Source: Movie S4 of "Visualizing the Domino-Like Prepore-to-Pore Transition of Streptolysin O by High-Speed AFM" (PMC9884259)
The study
The author uses high-speed atomic force microscopy (AFM) to film purified streptolysin O on a supported lipid bilayer (DOPC and cholesterol, 4:6) on mica. The protein assembles into arc- or ring-shaped oligomers. Earlier electron microscopy gave two heights above the membrane: about 10.9 nm (prepore) and 6.3 nm (pore, inserted in the membrane).

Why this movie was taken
It uses a purified mutant, SLO (C/A)-SS (G128C, S261C, C530A), with a disulfide bond between domains 2 and 3 designed to hold it in the prepore state. Oligomers were formed, unattached protein was washed away, and DTT (4–10 mM), which reduces disulfide bonds, was added. There is no fluorescent marker; the image is surface topography, with brighter presumably meaning higher (no colour scale is given). Single panel, 120 × 120 nm, 200 ms per frame, played at 5 frames per second; the printed clock runs from 0 to 4.8 s. It is not stated how long after DTT addition it starts. Scale bar 30 nm.

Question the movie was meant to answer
Do the height and shape of the mutant oligomers change in the presence of DTT, and if so, how and where within each oligomer?

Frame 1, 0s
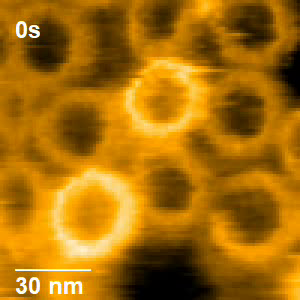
Streptolysin O is a cholesterol-dependent cytolysin, here packed as ring- and arc-shaped oligomers on a cholesterol-rich bilayer. In this toxin family, domain 4 anchors each subunit to cholesterol and the subunits join side by side into a prepore. Domain 3 then separates from domain 2, and its helices unfold into β-hairpins that form a membrane-spanning barrel. Domain 2 collapses as this happens, lowering the oligomer by about 4–5 nm, so height reports conformation. In this mutant, a disulfide clamps domain 3 to domain 2. DTT should cut it, and the experiment asks whether subunits then drop, and whether they do so together or piecemeal.

The population is already mixed. Two closed rings, each roughly 30 nm across, stand clearly above their neighbours, as expected for prepores still held upright. The surrounding rings, and an open, hooked arc at lower right, are lower and probably in the pore state, though without a height scale this is relative. Their deep lumens would fit lipid cleared from inside; the shallower lumens of the tall rings suggest retained membrane, but the tip may simply not reach the floor between tall walls. Since DTT is already present, the low oligomers may have converted before filming began, which this frame cannot show.

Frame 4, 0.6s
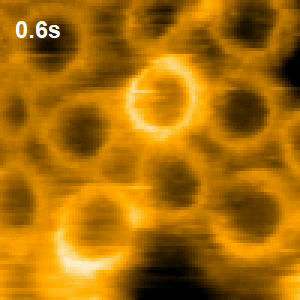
One tall oligomer, the lower-left ring, is now collapsing in stages, so its subunits do not drop all together. Its flank beside the dark gap loses height first, by 0.2 s, as the ring distorts. The upper arc follows by 0.4 s, then more of the left side by 0.6 s, leaving a tall crescent along the bottom and an isolated tall spot on the right. Most of the lowered arc still has a rim near the height of neighbouring rings, which favours prepore-to-pore conversion over subunit loss, though the first gap could include some detachment or tip disturbance.

The loss spreads largely between adjacent stretches, so a converted subunit probably strains its neighbour, while the remaining tall spot may be subunits whose disulfides are still intact. The lumen also deepens before the ring finishes converting, perhaps as lipid clears, or because the tip reaches further past the lowered wall. The other tall ring stays upright, so each oligomer starts independently.

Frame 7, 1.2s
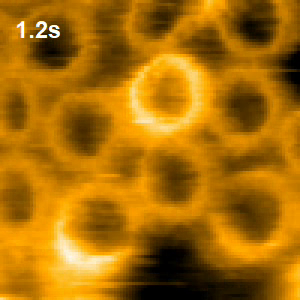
The converting oligomer loses its isolated tall spot, then pauses as a hybrid: most of its rim is low, while a crescent along the lower left stays upright. The spot has dropped nearly to rim level by 0.8 s and does not recover, so a small group of subunits flanked by lowered ones converted in about one frame. That fits neighbours pulling on it, or simply its last disulfides being reduced.

The crescent is about as tall and long at 1.2 s as at 0.6 s. Its end beside the dark gap fades and returns, so this is either a mobile stretch of wall or unsteady tip tracking, not conversion. Conversion has therefore slowed after the fast first phase, probably because these subunits are still clamped by their disulfides.

The lumen deepens by 0.8 s and stays deeper, suggesting lipid can leave a partly inserted ring, though easier tip access could contribute. The other tall ring keeps its height and shallow lumen.

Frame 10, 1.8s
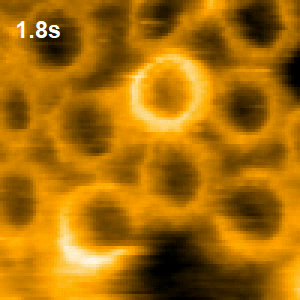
The half-converted oligomer holds its hybrid state: the lower-left crescent stays upright while the rest of its rim remains low, with no further conversion. The crescent's end beside the dark gap is still tall at 1.8 s, so its earlier fading was not conversion. The hybrid has now lasted about a second, whereas most of the ring dropped within 0.6 s. Contact with lowered neighbours is therefore not enough to bring these subunits down promptly. Probably their disulfides are still intact and each must wait for DTT, although a chance energy barrier after reduction would look the same.

None of the lowered stretches rises again, consistent with insertion being effectively one-way, and the lumen stays deep although the wall is only partly lowered. The other tall ring is briefly distorted at 1.4 s, along with streaks running past it, but is whole and upright by 1.6 s. That was most likely tip disturbance, so this oligomer still shows no sign of starting to convert.

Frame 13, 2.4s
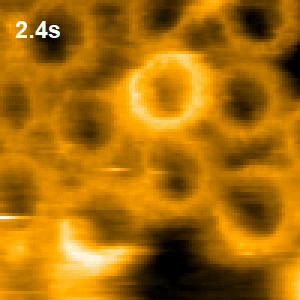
The hybrid oligomer still holds its tall crescent along the lower left, now about 1.8 s after most of its other subunits dropped. The crescent keeps its height and length through 2.2 s, so the boundary between upright and lowered subunits is stable on this timescale. This strengthens the idea that the remaining subunits are held by their own barrier, probably an intact disulfide, rather than being pulled down promptly by neighbours.

At 2.4 s the upper end of the crescent's left arm, raised above the rim until 2.2 s, lies at rim height, cut off by a sharp scan line; below that line the arm is still tall. One or a few boundary subunits may have converted, but poor tip tracking could also explain so abrupt an edge, and the low reading would need to persist. The lumen keeps the depth it has had since about 0.8 s, so nothing suggests that membrane is refilling it.

The other tall ring stays closed and upright with a shallow lumen, so it has not visibly begun to convert, despite sharing the same DTT.

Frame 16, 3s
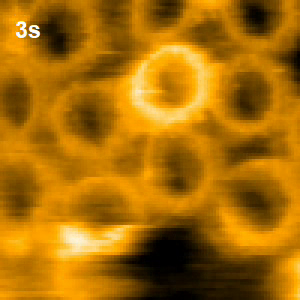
The hybrid oligomer has probably converted a little further: the left arm of its crescent, cut short at 2.4 s, falls to rim height along more of its length at 2.6 s and stays low through 3 s, even after allowing for drift. Three successive low frames favour a group of boundary subunits dropping about 2 s after the first phase, and the lowered upper arc is again well resolved beside them. Detachment, or a shift of that end under the tip, is still possible, because scan lines cut the top of the surviving crescent abruptly in each frame.

The surviving crescent along the lower wall stays tall but changes shape from frame to frame, and by 3 s its arm next to the dark gap lies closer to the upper arc. These upright subunits may be loosely held and swinging inward, probably helped by the tip.

The lumen becomes shorter between the upper arc and the crescent, but it keeps almost the depth it gained by 0.8 s. It has been slightly shallower than the lumens of lowered rings throughout, so either some membrane remains inside or the tip does not quite reach the floor.

The other tall ring remains closed and upright.

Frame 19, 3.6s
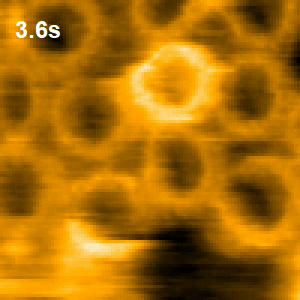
The hybrid oligomer recovers only part of the arm it seemed to lose, so a smaller group of subunits probably has converted. The left arm is still low at 3.2 s and flickers tall through streaks at 3.4 s. At 3.6 s only its lower part, next to the crescent's core, is cleanly resolved and upright. The upper part, level with the middle of the lumen, again lies at rim height, as it has since about 2.6 s.

The lower part was therefore more likely pushed aside or poorly tracked than inserted, since a lowered, inserted subunit would not be expected to rise again. The upper part fits slow conversion at the boundary, although the one streaked frame in which it looks tall leaves detachment or displacement open.

The crescent's core has now outlasted the fast first phase by about 3 s, so its subunits probably still face their own barrier, such as unreduced disulfides, while staying flexible where they border lowered neighbours. Lumen depth remains poor evidence for lipid loss, because even the already low lower-right oligomer looks shallower at 3.4 s and deep again at 3.6 s.

The other tall ring has a ragged, slightly angular outline at 3.6 s but stays closed and upright, so this is not yet evidence of conversion.

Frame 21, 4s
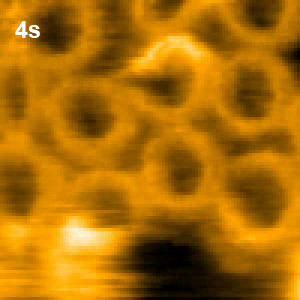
The second tall oligomer now converts, and again in stretches. Between 3.6 and 3.8 s its left and lower walls drop to about the height of neighbouring rings, while the upper and right walls stay tall. The right wall follows by 4 s, leaving an upright arc along the top. At 3.8 s low left and tall right walls lie side by side at the same level of the scan, so this is a real hybrid rather than one uniform drop caught mid-scan.

The lowered lower and right walls remain traceable at neighbouring-rim height, favouring prepore-to-pore collapse over detachment there. The left side behaves differently: by 4 s it sinks slightly below rim height and a dark gap leads from it into the lumen. The surviving arc's left end splays outward beside that gap, so the wall has probably parted, or lost subunits, where upright and lowered stretches meet. The lumen deepens to about the level of lowered rings as the walls fall, fitting lipid clearance or easier tip access.

Repeating this sequence about 3.6 s after the first ring suggests that starting is the slow, chance step, perhaps disulfide reduction, with rapid spread afterwards. Two rings are too few to settle that. The first ring's crescent stays tall, though more compact.

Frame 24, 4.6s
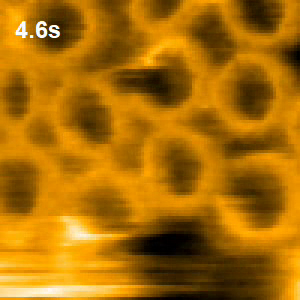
The second oligomer now lowers most of its remaining upright arc, about 0.8 s after its first walls fell. The top stays tall through 4.2 s and is still tall at 4.4 s, but there a sharp scan line cuts its flanks. By 4.6 s the top and right are close to neighbouring-ring height, leaving only a slightly raised stretch at the upper left, next to the opening. The wall remains continuous there, which favours collapse into the pore state over detachment. The drop may have begun during the 4.4 s scan, and tip force could have helped trigger it: in disulfide-locked perfringolysin O, a relative, pressing with an AFM tip lowers prepores without any reducing agent (PMC4714976).

The gap on the left deepens until it joins the lumen at nearly the same depth, so the wall has probably parted or lost subunits there, leaving an arc. In other work, truncated SLO oligomers also form functional pores (reviewed in PMC4043118), so a closed ring is not required, although the depth alone cannot prove lipid loss.

The first ring's crescent looks slimmer but keeps a tall core, so those subunits have now stayed upright for about 4 s after the rest of the ring fell.

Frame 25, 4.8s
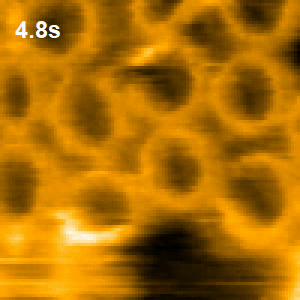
The second oligomer has held its lowered state into the last frame. Its top and right walls remain near neighbouring-ring height, so their drop at 4.6 s persisted, as expected for insertion. A short raised stretch survives at the upper left, beside the opening, and is probably a few subunits still upright or lifted at a broken end. The opening itself is narrower and shallower than at 4.6 s, so its earlier depth was partly tip-dependent. Parting of the wall remains likely, but subunit loss is less certain.

The first ring's crescent again runs continuously along the lower-left and bottom wall, so its slimming at 4.6 s was flicker or flexing, not conversion. The upper part of its former left arm stays at rim height, as in nearly every frame since 2.6 s, which supports a small, late conversion there.

Both oligomers therefore lost height stretch by stretch, starting about 3.6 s apart and leaving upright remnants. This fits local, partly cooperative prepore-to-pore collapse. Disulfide reduction probably permits it, but without a no-DTT comparison here, and with the tip touching the rings throughout, the movie alone cannot prove that cause.

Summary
Streptolysin O subunits assemble on cholesterol-rich membrane as upright prepores. In this toxin family, domain 3 then releases from domain 2 and forms membrane-spanning β-hairpins while domain 2 collapses, lowering the oligomer. Here a disulfide should block that step until DTT reduces it, as DTT releases disulfide-locked prepores of the related suilysin (PMC4381977).

At 0 s two closed rings stand tall among lower, probably already converted, rings and arcs. The first ring starts to lose height by 0.2 s and is mostly low by 0.6 s. An isolated tall spot drops by 0.8 s. The remaining crescent loses the upper part of its left arm at about 2.4–2.6 s, apart from one streaked frame at 3.4 s, while its core stays upright through 4.8 s, flexing or flickering under the tip. The second ring stays tall through 3.6 s. Its left and lower walls drop by 3.8 s, its right wall by 4 s, and most of its upper arc by 4.6 s, leaving a short raised stretch beside an opening. Starting is therefore staggered, subsequent lowering is fast but piecemeal, and neither oligomer fully finishes. No large lowered stretch lastingly rises again.

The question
Yes: both tall oligomers lose height in the presence of DTT, stretch by stretch rather than as whole rings. Upright and lowered regions coexist within one oligomer, shown best at 0.6–2.2 s and 4.8 s for the first ring and 3.8–4 s for the second. Lowered walls settle near the height of neighbouring low rings. Shape changes too: the first ring distorts, while the second probably parts on its left side (4–4.8 s).

The movie answers where and in what order clearly, but the rest only partly. Without a height scale, the drop fits about 10.9 to 6.3 nm but is not measured here. DTT dependence is not shown without a control. Tip force may contribute, since pressing alone lowers disulfide-locked perfringolysin O prepores without any reducing agent (PMC4714976). Individual subunits are not resolved. In the paper's wild-type movie (file 1), with no locking disulfide, a ring also lowers in stretches, pausing as a tall arc from 0.4 to 0.8 s before it is low at 1 s. Piecemeal lowering by itself therefore does not show that disulfide reduction sets the pace.

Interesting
1. The core of the first ring's crescent outlasts the ring's fast lowering by over 4 s, far longer than the pause in that wild-type ring, and this stretch already looked tallest at 0 s. Its subunits may keep intact disulfides or sit on different support. The persistence is clear, the cause uncertain. Dwell times across DTT concentrations, with a cysteine-free control, would help separate reduction from a later barrier.

2. The second ring probably opens near the boundary between upright and lowered subunits, suggesting that mismatch strains their contacts. Confidence is moderate to low, because the gap's depth varies with tip tracking. Repeated imaging at lower force, or inter-subunit crosslinks, could test this.

3. Both lumens deepen before their walls are fully lowered, so partial insertion may already clear lipid. The first lumen keeps most of its depth from 0.8 s onward although its wall is still partly tall, but stays slightly shallower than those of low rings; the second becomes as deep as they are. Confidence is low, because tip access also improves as walls fall. Simultaneous single-channel conductance and AFM, or conductance of mixed locked and unlocked oligomers, could show whether hybrids are open pores.

